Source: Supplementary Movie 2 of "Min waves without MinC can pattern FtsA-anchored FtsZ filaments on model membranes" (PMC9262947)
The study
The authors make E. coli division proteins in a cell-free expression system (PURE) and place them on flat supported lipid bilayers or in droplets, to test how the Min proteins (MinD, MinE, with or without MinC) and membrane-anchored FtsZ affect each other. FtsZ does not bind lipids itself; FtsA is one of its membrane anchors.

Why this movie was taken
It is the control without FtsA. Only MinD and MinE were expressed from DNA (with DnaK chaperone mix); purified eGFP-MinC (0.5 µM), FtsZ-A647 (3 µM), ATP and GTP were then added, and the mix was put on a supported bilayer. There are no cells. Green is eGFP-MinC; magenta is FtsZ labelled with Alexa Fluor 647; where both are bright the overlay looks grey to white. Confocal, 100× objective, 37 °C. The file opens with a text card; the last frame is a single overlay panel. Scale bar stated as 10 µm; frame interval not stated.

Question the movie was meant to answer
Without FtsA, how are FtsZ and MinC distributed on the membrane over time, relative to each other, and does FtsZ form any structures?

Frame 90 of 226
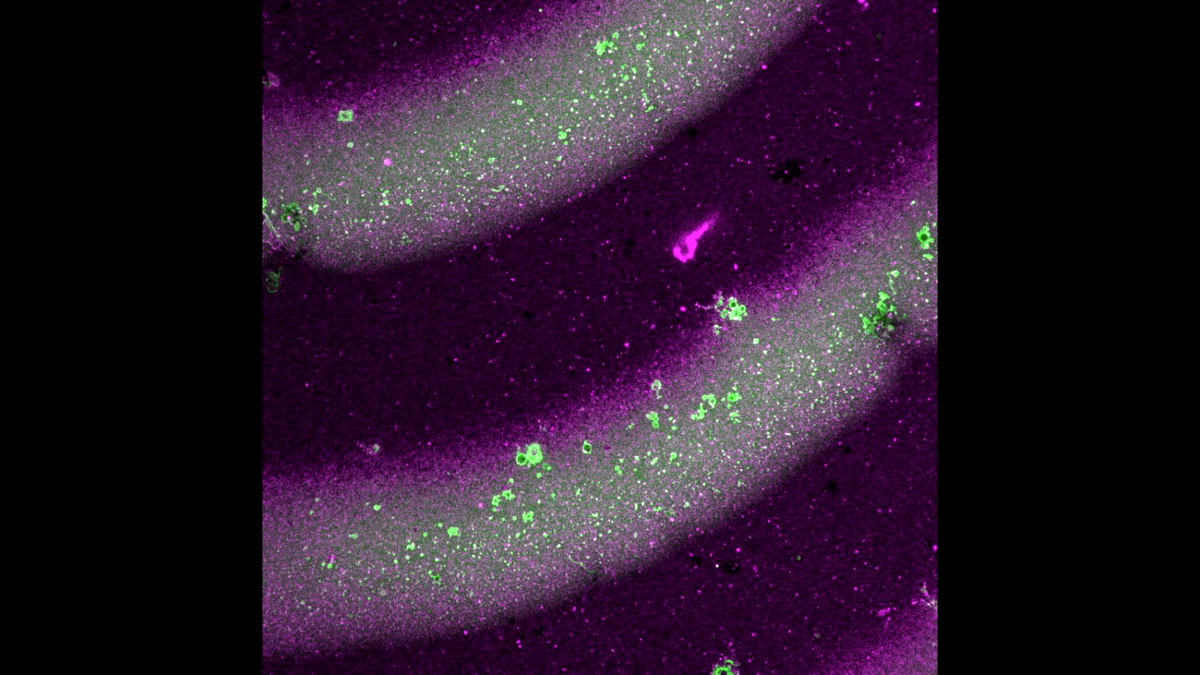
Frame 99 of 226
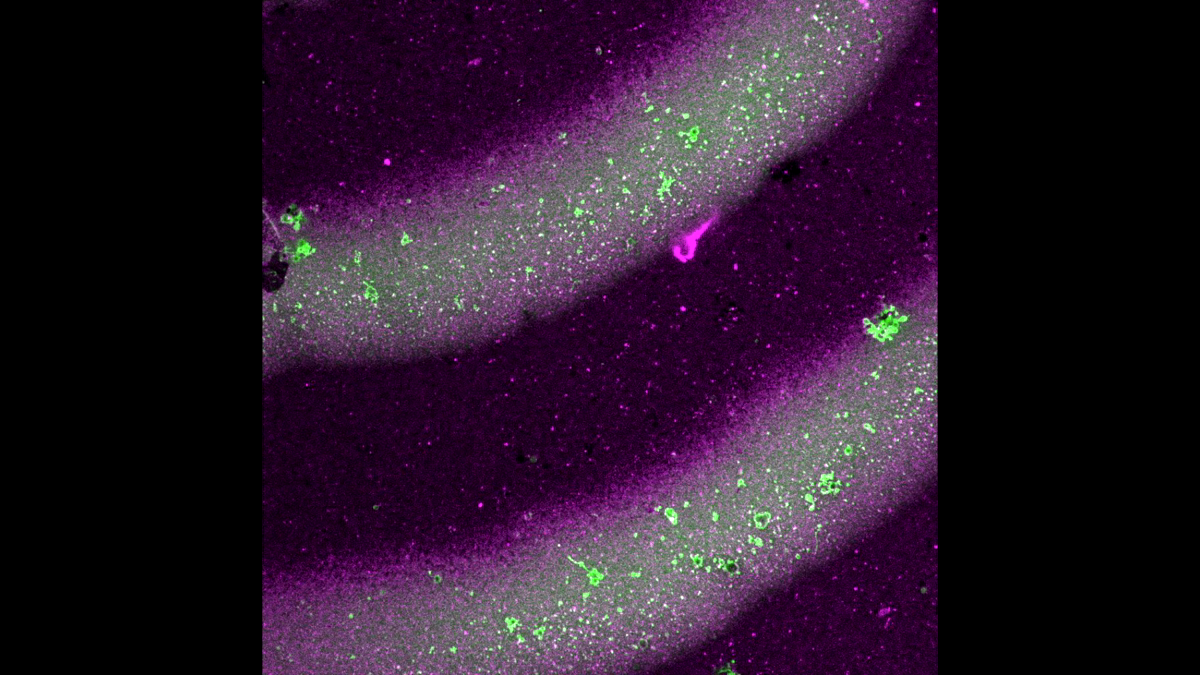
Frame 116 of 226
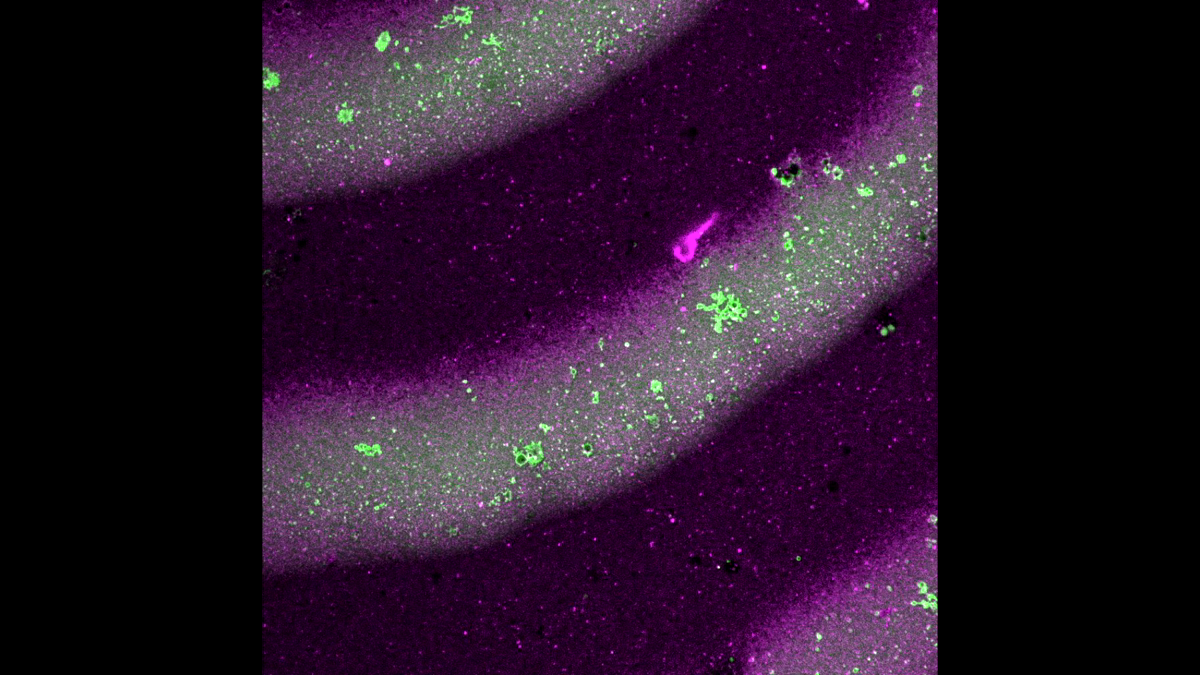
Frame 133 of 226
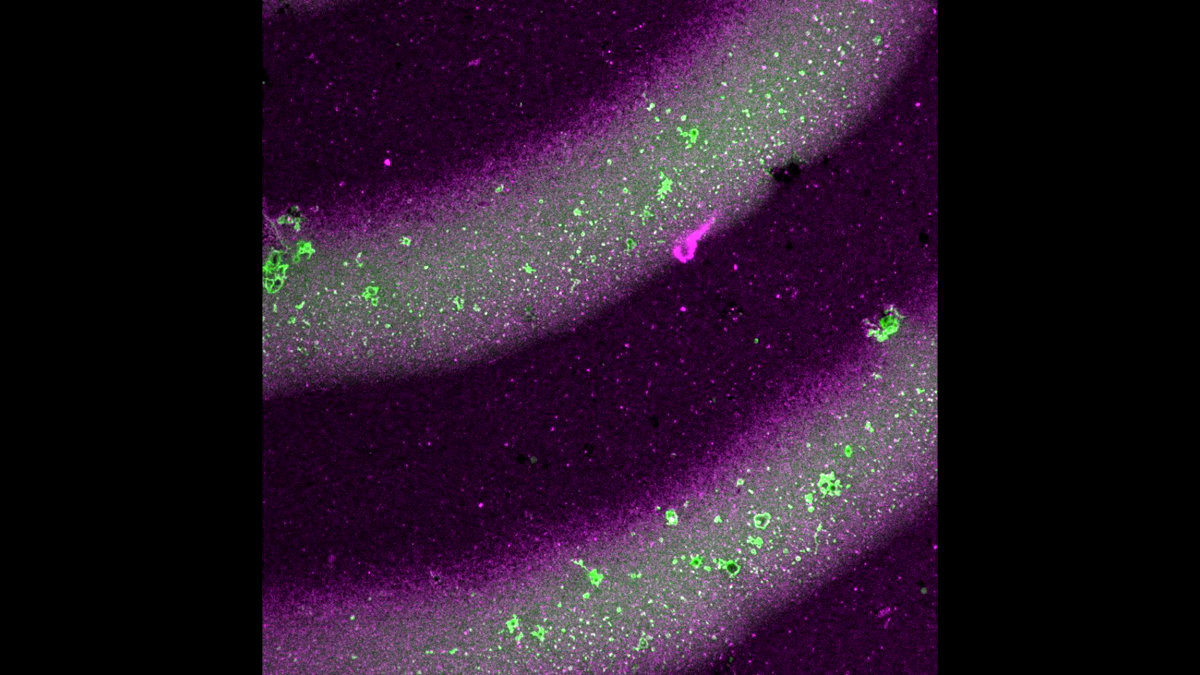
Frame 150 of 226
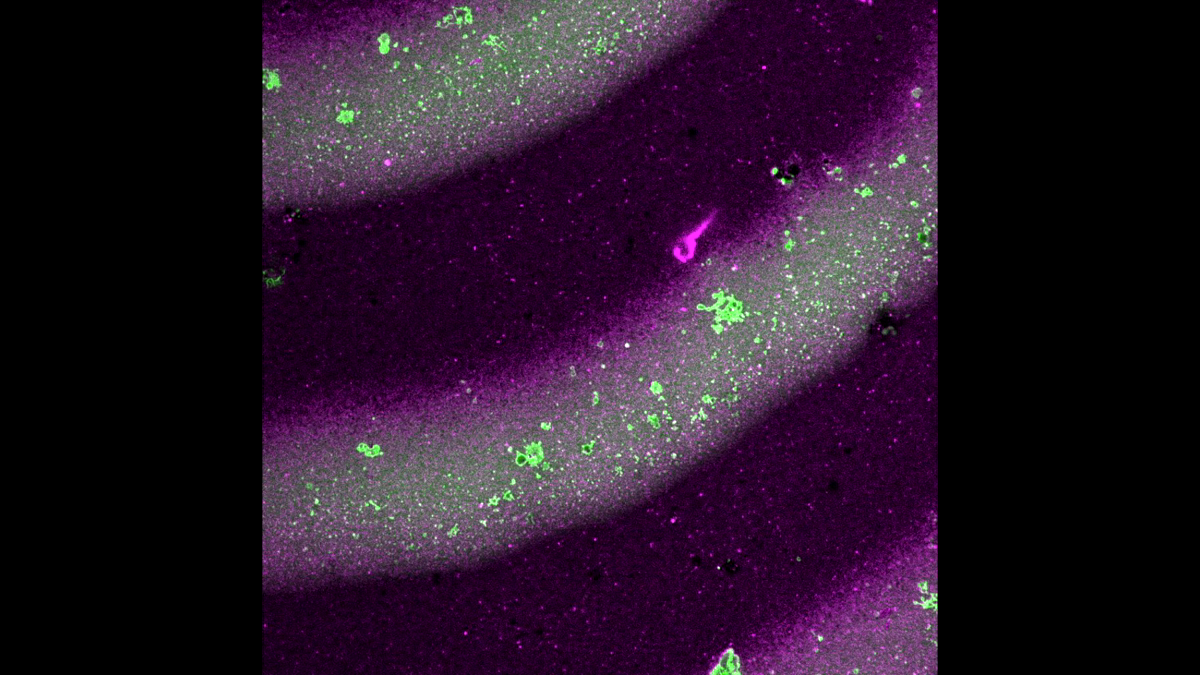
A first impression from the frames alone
FtsZ-A647 outlasts eGFP-MinC at the rear of each wave, leaving an FtsZ-rich, MinC-poor zone. Frames: each band has a broad FtsZ fringe behind the MinC region, while both proteins rise together at the opposite edge. The fringe returns in every cycle. The background predicts at most simple co-localisation. Known: FtsZ has no lipid anchor, and MinE competes with MinC for MinD. Inference: FtsZ polymers may be held by sparse MinC and detach slowly, or FtsZ may have a weak membrane hold that does not need MinC. Unlabelled MinC, if any, and display thresholds could also hide residual MinC. Calling it a lag depends on the inferred travel direction.

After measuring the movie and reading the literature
FtsZ fringe behind Min waves lacking FtsA
In the one movie without its usual membrane anchor, the division protein FtsZ rides on Min protein waves as a flat-topped band wider than the visible MinC band and trailing behind it, as expected if a little MinC already holds nearly all the FtsZ it can, plus a delay of about one second that may be biological or may come from imaging the two colours in turn.

What cannot be settled comes first: whether the delay below is biology or microscope timing needs simultaneous two-colour detection or reversed channel order, and neither is available. Everything rests on one movie, one field and about four wave cycles, because no other movie opened lacks FtsA.

Without its anchor FtsA, FtsZ still reaches the membrane wherever the Min wave carries MinC. The first reader saw an FtsZ-rich fringe left behind as visible MinC disappears. The fringe is there. The movie holds 16 distinct images; pooling pixels by wave phase gives a two-colour profile. At the rear, the FtsZ half-maximum trails that of MinC by about 0.07 of a cycle in 16 of 16 images, about 3 s if the period is 47 s, as inferred from the 190 s kymograph. The front speaks against a simple lag: onsets coincide, but FtsZ reaches half-maximum before MinC, also in 16 of 16. FtsZ is a wider, flat-topped band.

That shape suggests saturation. Moving FtsZ by 1.1 s brings its rising and falling branches, plotted against MinC, close to one saturating curve, the mismatch falling from 21.7 to 2.2 grey levels. Saturation alone or delay alone leaves about 6 grey levels of error, both together 1.2, in fits to this single pooled profile. Why FtsZ plateaus is untested: full occupancy of MinC, MinC acting on polymers, and nonlinear detection remain possible. Green is clipped to zero in almost half the pixels, so the fringe may hold more MinC than it shows, though clipping cannot explain the branch difference at visible MinC.

The authors' control without MinC shows no FtsZ on MinDE waves. That makes MinC necessary, argues against an independent membrane hold, and, with bright green waves and a dark FtsZ channel, against bleed-through; Movie 1 was a weaker, mixed control. MinE displacing MinC and micromolar MinC-FtsZ affinity are known.

The delay of about one second fits slow release as well as a fixed shift, and turn-by-turn scanning would give a fixed shift. The Methods passage does not say, and a speck test was uninformative. Direction is inferred from sampling at four images per cycle; my speed, about 1.2 um/s, is at the high end of the authors' values, but the reverse would be well beyond them.

The paper plots the asymmetric plateau in Fig. 2f but writes only that FtsZ travels in phase with MinC. The finding is real in the pixels, probably mostly saturable recruitment, with a small unresolved lag.

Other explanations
(1) Sequential channel scanning, FtsZ imaged about 1 s before eGFP: Methods passage names a Nikon A1R with 488 and 640 nm lines, not the acquisition order. Explains the shift, not the extra width at both edges. About 55% for the delay. The one test tried (transient specks, n=18) did not discriminate.
(2) Real slow FtsZ release, tau about 1.2 s: fits about equally well (rms 1.4 against 1.2 for pure delay). About 35% for the delay.
(3) Black-level clipping alone: hides MinC tails and makes the fringe look MinC-free, but cannot remove the branch difference at visible MinC levels (G=8: 43.6 against 71.9). Contributes, not sufficient.
(4) Hold by membrane, MinD or MinE without MinC: Fig. 3j shows no recruitment. Below 5%, except a hold acquired after MinC loading, untested.
(5) Bleed-through of eGFP into far red: green cannot make magenta where green is near zero, and Fig. 3j has bright eGFP-MinD waves with a dark FtsZ channel. Movie 1 is a weak control: r=-0.16 overall, but FtsZ-channel intensity was slightly higher where green was highest (37.7 against 33.7), so it does not exclude a small contribution. Unlikely.
(6) Reversed travel direction by undersampling: would need about 16 s period and about 3.5 um/s. Authors give 0.71 +/- 0.30 um/s, with individual values up to about 1.5. My forward speed, about 1.2 um/s, is itself at the high end. Reversal below 5%.

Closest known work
Nearest: PMC9262947, the source paper (passages and figures opened): same data, reports in-phase travel and plots the asymmetry in Fig. 2f; left as new are the quantified widening, the saturating relation and the roughly 1 s delay of uncertain origin. 
PMC6803595 (opened, passages): review; MinE displaces MinC from MinD through an overlapping site, and MinC-C binds the FtsZ C-terminal peptide. Supplies the mechanism; no anchorless FtsZ wave profile in the passages read. 
PMC11938149 (opened, passages): MinC-FtsZ Kd about 1-10 uM; solution work, no waves. 
PMC4215534 (opened, passages): eGFP-MinC follows MinDE; FtsZ is self-anchored (mts), so differs. 
PMC6158289 (opened, passages): MinDE patterns other membrane proteins; MinC follows MinDE; no anchorless FtsZ in passages read. 
PMC9569390: search hit only, not opened; Min plus FtsA-FtsZ in vesicles. Several older key papers were not in the searchable set, so absence is not proof.

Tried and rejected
Transient specks to reveal channel timing: only 18 transients, indistinguishable from static ones, so uninformative (first script failed on array size). Lateral misregistration: rejected. Linear response with delay, or saturation without delay: each leaves about 6 grey levels rms against 1.2 together. Pure delay and first-order release could not be separated. Movie 1 as bleed-through control: mixed result. Repeat in Movies 1 and 3: not testable because both contain FtsA.

